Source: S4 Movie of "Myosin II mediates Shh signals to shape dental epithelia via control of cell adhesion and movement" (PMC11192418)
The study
The authors ask how the epithelium of the developing mouse incisor invaginates into the underlying mesenchyme, and test the roles of non-muscle myosin II and Shh signalling using conditional mutants, drug-treated explants and live imaging.

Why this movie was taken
It is part of the basic description of cell behaviour in control tissue (K14CreER;R26mT/mG, no myosin deletion), here around the basal layer at the ventral apex of the tooth bud. A sagittal slice of embryonic mandible (E13.0 in the text; Methods say dissected at E12.5) is kept in culture and imaged by two-photon microscopy. Cell membranes are labelled: green (membrane GFP) in cells with CreER recombination and their progeny, red (membrane tdTomato) where there was none. Pink, cyan and orange dots mark cells the authors follow; a white arrow points to part of a followed cell. Single panel; z-stacks taken every 5 min; printed clock 00:00 to 08:00 (read as h:min). Whether a frame is one plane or a projection is not stated. Scale bar 20 µm.

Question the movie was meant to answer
How do cells of the basal layer behave over several hours, and where do they and any daughters end up?

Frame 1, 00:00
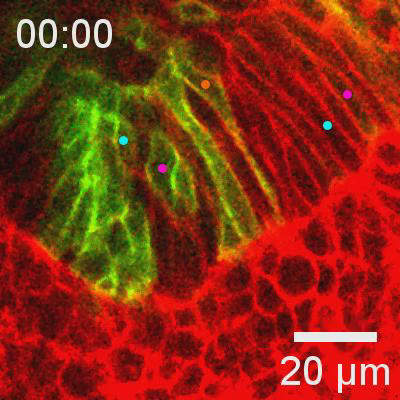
The dental epithelium here is a bud pushing into the mesenchyme of the embryonic jaw. Its outer basal cells are polarised, each with its basal end on the basement membrane and its other end toward the suprabasal core. In other pseudostratified epithelia, nuclei travel along such tall cells and mitosis occurs at the side away from the basement membrane, letting cells divide without breaking up the crowded layer. The movie can test whether this tissue behaves similarly, and whether cells or daughters keep their basal contact or leave for the core.

At the start, the basal cells are tall and tightly packed, some spanning roughly 40 µm, and they fan around the ventral apex. Mosaic membrane GFP marks recombined cells, so individual outlines stand out from unrecombined tdTomato neighbours; both are control cells. One followed GFP cell holds its body near the core and sends a thin process to the basement membrane, probably with its nucleus displaced inward. Another is spindle-shaped, its basal contact not resolved in this view. The mesenchymal cells are compact and rounded, with bright tdTomato outlines defining the tissue boundary; one large, circular cell may be rounding for mitosis. No movement can be inferred yet.

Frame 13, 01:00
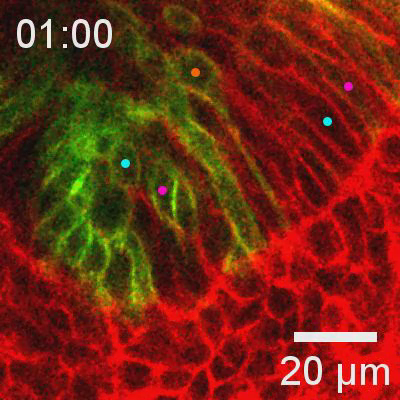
An unfollowed basal cell near the apex rounds up and divides close to the basement membrane, showing that mitosis here can occur at the basal side of the layer. Outlined by tdTomato and lying just basal to the followed spindle-shaped GFP cell, it swells from about 00:20, is round by 00:30–00:40, broadens along the basement membrane at 00:45 and by 00:50 is two profiles about 9 µm apart, side by side.

Other cell bodies shift along their long axis, as expected if nuclei migrate between the basement membrane and the core. The GFP cell already displaced inward moves a few micrometres further coreward and swells into a rounded body over roughly 40 minutes, while a thin process still runs back close to the basement membrane. It could be entering mitosis or simply holding its nucleus near the core; no DNA marker decides. Two followed cells nearer the apex sink about 5 µm basally, mostly after 00:20, partly with the tissue, since the nearby basement membrane shifts about 3 µm. The followed tdTomato cells on the flank barely move, so movement is not synchronised. The circular mesenchymal cell loses its round profile by about 00:20, with no daughters resolved.

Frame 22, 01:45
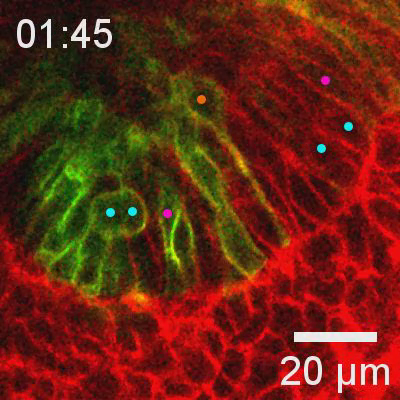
Two followed basal cells divide within the epithelium, both roughly parallel to the basement membrane, which would initially place their daughters side by side instead of sending one to the core. The tdTomato cell on the flank rounds from about 01:10 while shifting some 4 µm basally and is followed as two daughters by 01:40, which then separate to about 8 µm. The GFP cell near the apex moves about 12 µm basally, more than its surroundings, rounds by 01:30, and at 01:45 is broadened with two daughters marked. It is probably in anaphase or early cytokinesis, since no complete partition is resolved.

Both cells move toward the basement membrane, not the core, before dividing, so mitosis here is not confined to the core-facing side. The flank neighbour shifts about 6 µm coreward, by its own nuclear migration or pushed by the rounding cell.

The tethered GFP cell remains rounded without dividing, so an inward-displaced nucleus in interphase fits it better than mitosis.

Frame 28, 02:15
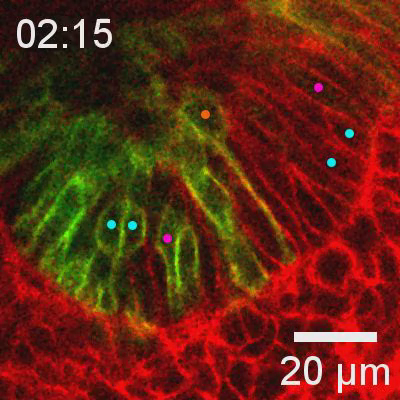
The GFP cell near the apex completes cytokinesis, confirming the division suspected at 01:45. A membrane separates its two daughters from about 01:50, and by 02:15 a clear GFP-labelled border runs between them. They stay side by side while the pair narrows from roughly 14 to 12 µm and lengthens toward the basement membrane, as expected if mitotic rounding is relaxing and crowded neighbours are squeezing them. Thin GFP-labelled membrane runs basally below the pair, perhaps a retained or regrowing process, but which daughter owns it is unresolved.

The tdTomato daughters on the flank remain about 8 µm apart. The one farther from the basement membrane moves roughly 2 µm closer to it, so neither is leaving for the core.

The other followed GFP cells descend 4–6 µm, mostly with the surrounding tissue; bud growth and slice drift cannot be separated here. The tethered cell stays rounded and undivided. A mesenchymal cell beside the flank rounds by about 02:00, probably entering mitosis.

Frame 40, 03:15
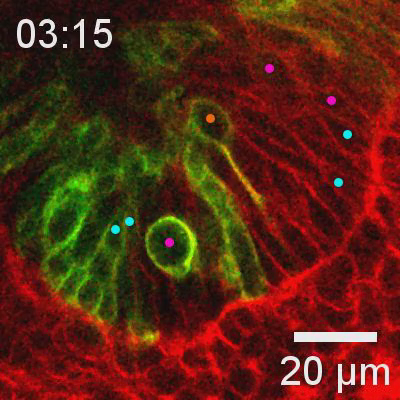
Two more basal cells enter or pass through mitosis. The tdTomato cell on the flank shifts about 4 µm coreward, rounds from about 02:30 and is followed as two daughters from 02:50. Its division axis lies along the long axis of the surrounding cells, unlike the earlier planar divisions. The daughters separate from about 8 to 17 µm, one moving coreward and the other basally; whether the inner one keeps basal contact is unresolved. The GFP cell near the apex stays slender until about 02:35, then rounds to roughly 12 µm by 02:55, well above the basement membrane. This is probably mitotic rounding, driven in other cells by cortical tension and osmotic swelling (PMC7423972). It presses the GFP neighbour sharing its bright lengthwise border into a thin sliver along its side, so the crowded layer yields to the rounding cell.

The earlier GFP daughters become slender side by side, consistent with re-entering the columnar layer. The flank pair spreads to about 12 µm along the basement membrane.

The bright part of the tethered cell's process shortens by roughly 14 µm while its body barely moves, but a faint strand and a dim foot near the basement membrane persist. The process is thus probably leaving focus and not detaching.

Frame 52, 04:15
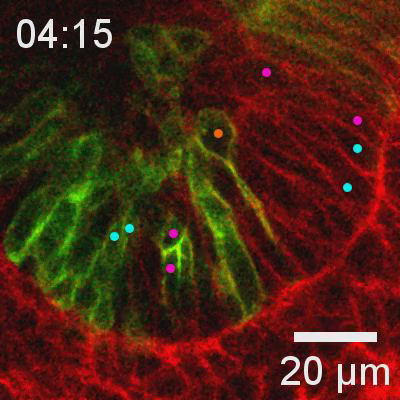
The GFP cell near the apex divides, confirming that its rounding was mitotic, and its daughters fit themselves back among the columnar cells. Its furrow shows at 03:20, and by 03:25 it is two rounded cells about 8 µm apart on an oblique axis. By 03:55 the pair has turned into line with neighbouring cells, one daughter coreward and one basal, while both narrow. From 04:05 a bright membrane runs lengthwise beside the basal daughter, with a fainter outline beyond it. This is most likely the squeezed GFP neighbour expanding again, because the mother shared such a border with it before rounding; no basal process from the inner daughter is resolved.

Farther round the bud, an unfollowed GFP cell rounds by about 03:25 and by 03:55 appears as two profiles stacked along the cells' long axis, so it has probably divided.

On the flank, the basal daughter of the second division moves about 8 µm basally, mostly by 03:35, whereas its sister shifts about 1 µm. Their separation reaches about 25 µm, so sisters can settle at different depths. Fast nuclear return is likely, with some tissue drift.

The tethered cell's bright process lengthens again by about 6 µm, consistent with returning to focus.

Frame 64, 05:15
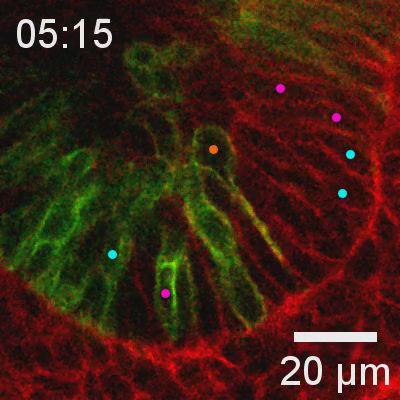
The basal daughter of the last GFP division near the apex is becoming columnar again and stretches back toward the basement membrane. Its dark centre, probably the nucleus, moves about 6 µm basally, while the membrane separating it from its sister and the nearby tissue edge shift about 2–4 µm, so drift explains only part of this. By 04:55–05:15 its narrow outline reaches close to the basement membrane. The bright lengthwise membrane beside it also extends basally; this is probably its border with the GFP neighbour on that side, which lengthens as both cells reoccupy the space taken by the rounded mother. The inner sister and one daughter of the earlier GFP division are no longer marked after 04:55, which does not show that they left the layer.

On the flank, the widely separated sisters reverse direction. The basal one drifts about 5 µm coreward, mostly before 04:55, and the inner one then moves about 5 µm basally, mostly after it. Their gap falls from 25 to 15 µm, so their earlier depths were not final positions; nuclear movement or crowding could drive this.

The tethered cell remains undivided and elongates slightly, its process persisting.

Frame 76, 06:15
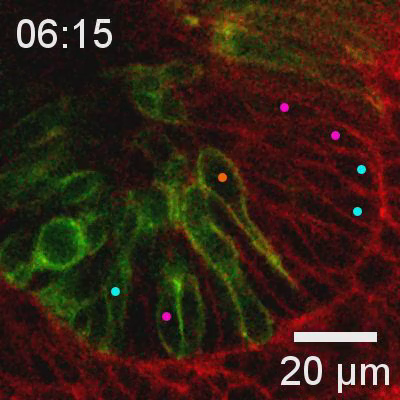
Another basal GFP cell rounds up, probably for mitosis, while the marked GFP daughters near the apex settle back into columnar form. The rounding cell, farther round the bud from the followed GFP daughters, swells along its elongated body from about 05:45 and is a circle about 11 µm across by 06:05–06:15, its centre still roughly 14 µm from the basement membrane. It has not divided yet.

Near the apex, the marked daughter and a slender GFP cell lie side by side, sharing one lengthwise membrane that reaches the basement membrane, while the cross-membrane capping the marked daughter fades. The partner is most likely the GFP neighbour that bordered the mother before division, with its cell body now lowered; the unmarked inner sister cannot be identified, so neither its reinsertion nor its departure is shown. The marked daughter's 5 µm descent is mostly tissue drift. The earlier GFP daughter moves 9 µm basally, about twice the local drift.

The tethered cell descends with its process, which thickens from the body end, perhaps as cytoplasm enters it. On the flank, the separated sisters hold at about 15 µm apart; the planar pair edges 2–3 µm nearer the basement membrane.

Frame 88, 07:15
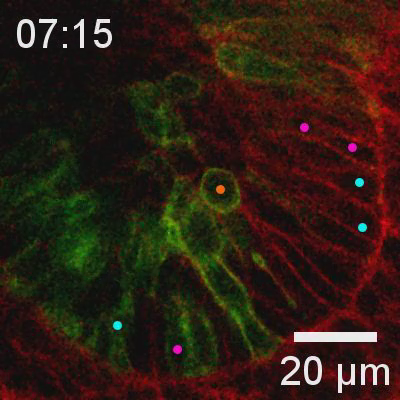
The tethered GFP cell draws its body contents out of its basal process and rounds up, leaving only a thin remnant behind. At first the thickened process tapers smoothly into the body. From 06:35 to 07:05 the tapered base withdraws about 10 µm coreward while the body centre stays nearly still, and membrane GFP brightens there, probably as surplus membrane folds. By 07:15 the body is about 10 µm across. A fine thread extends toward the basement membrane, its swelling compacting into a bead, probably trapped cytoplasm. Mitotic cells in intestinal epithelium keep such a basal process (PMC5702049), but a cell delaminating toward the core would also empty its base, and nothing here yet decides between them. The thread's links to body and basement membrane are unresolved.

The other rounded GFP cell blurs after 06:35 without a resolved division. The followed daughters near the apex descend about 8 µm, some 4 µm beyond the shift of the basement membrane. On the flank, the separated sisters move about 5 µm basally together, keeping roughly 15 µm between them, and all four daughters remain within the layer.

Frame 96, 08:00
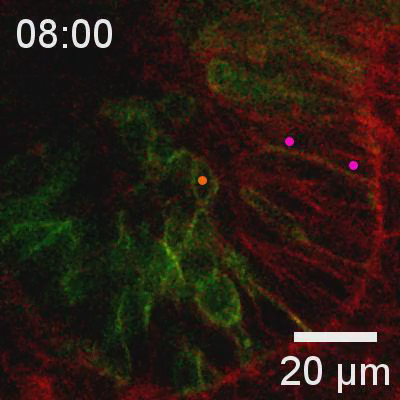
The tethered GFP cell loses its rounded shape without a resolved division and ends closer to the core, which favours delamination over mitosis. From about 07:30 its profile narrows from roughly 9 to 6 µm as it shifts about 5 µm coreward and abuts suprabasal GFP cells, against the basal drift of the surrounding tissue. Tilting out of focus could also narrow it and hide a division. A GFP thread still runs toward the basement membrane, so detachment is unproven, as is the thread's ownership.

A neighbouring GFP cell near the apex draws its contents out of its basal end. It bulges by 07:40, and by 08:00 is an oval about 11 by 13 µm, with a thin, beaded process left basally. Probably it is rounding for mitosis, undivided when the movie ends.

On the flank, the separated sisters keep their different depths, about 15 µm apart, while sliding with the tissue; neither returns to the other's level nor leaves for the core. The planar pair stays near the basement membrane until its marks end after 07:50. Most followed daughters thus remained basal while tracked, though at changing depths.

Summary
The dental epithelium keeps a crowded basal layer in which cells shift their bodies between the basement membrane and the core, round up, divide and become columnar again. At 00:00 tall basal cells fan around the apex. An unfollowed cell divides close to the basement membrane by 00:50, and four followed cells divide later within the layer. A tdTomato flank cell (two daughters by 01:40) and a GFP cell (separated by about 01:50) divide roughly parallel to the basement membrane. A second flank cell divides along the cells' long axis by 02:50, and a second GFP cell obliquely by 03:25.

The tracked GFP daughters narrow and stretch basally from 02:15 to 06:15. The widely separated flank sisters change depth, their gap going from about 25 µm at 04:15 to 15 µm by 05:15, where it stays. One tethered GFP cell never visibly divides. It empties its basal process between 06:35 and 07:15 and ends nearer the core. Slice drift and fading signal limit the later readings.

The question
The movie answers this partly. Basal cells move their bodies, divide at several depths and orientations, and most daughters remain in the basal layer while tracked. The divisions show best at 00:45–00:50, 01:45–01:50, 02:50 and 03:20–03:25. The return to columnar form is clearest for the basal GFP daughter at 04:15–06:15; its inner sister loses its mark after 04:55 and its fate is not shown. The separated flank sisters are still within the layer at 08:00, at different depths. The tethered cell may be leaving for the core (07:15–08:00), but detachment is unproven. Several daughters lose their marks before the end, basal contacts are often unresolved, and few cells are followed, so final fates and their frequencies remain open.

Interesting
1. Division position and orientation vary: one cell divides close to the basement membrane (00:50), and no followed cell visibly reached the core-facing edge before dividing. Mitosis here may be less tightly placed than in classic pseudostratified epithelia. I am fairly sure of the variation, less of its generality. Nuclear and spindle markers with 3D tracking of many divisions would test it.

2. Mitotic rounding squeezes a GFP neighbour into a sliver (02:50–03:15), which then expands again beside the basal daughter (from 04:05). Their shared border resembles a process sent basally by the inner daughter, but such a border existed before division, so reinsertion is not shown; confidence is moderate. Other movies of this study show inner daughters extending protrusions to the basement membrane, and in epidermis a kept basal foot predicts a return to the planar position (PMC6959978). Sparse multicolour labelling with a basement-membrane marker would show who owns each process.

3. Two GFP cells leave thin, beaded basal processes as their bodies round (07:15, 08:00). These could be mitotic tethers or, in the tethered cell, a stage of delamination, which its coreward end position favours. Confidence is low to moderate. Longer 3D imaging with H2B and a cell-cycle reporter would separate them, and cutting the thread by laser would test whether it anchors the cell.

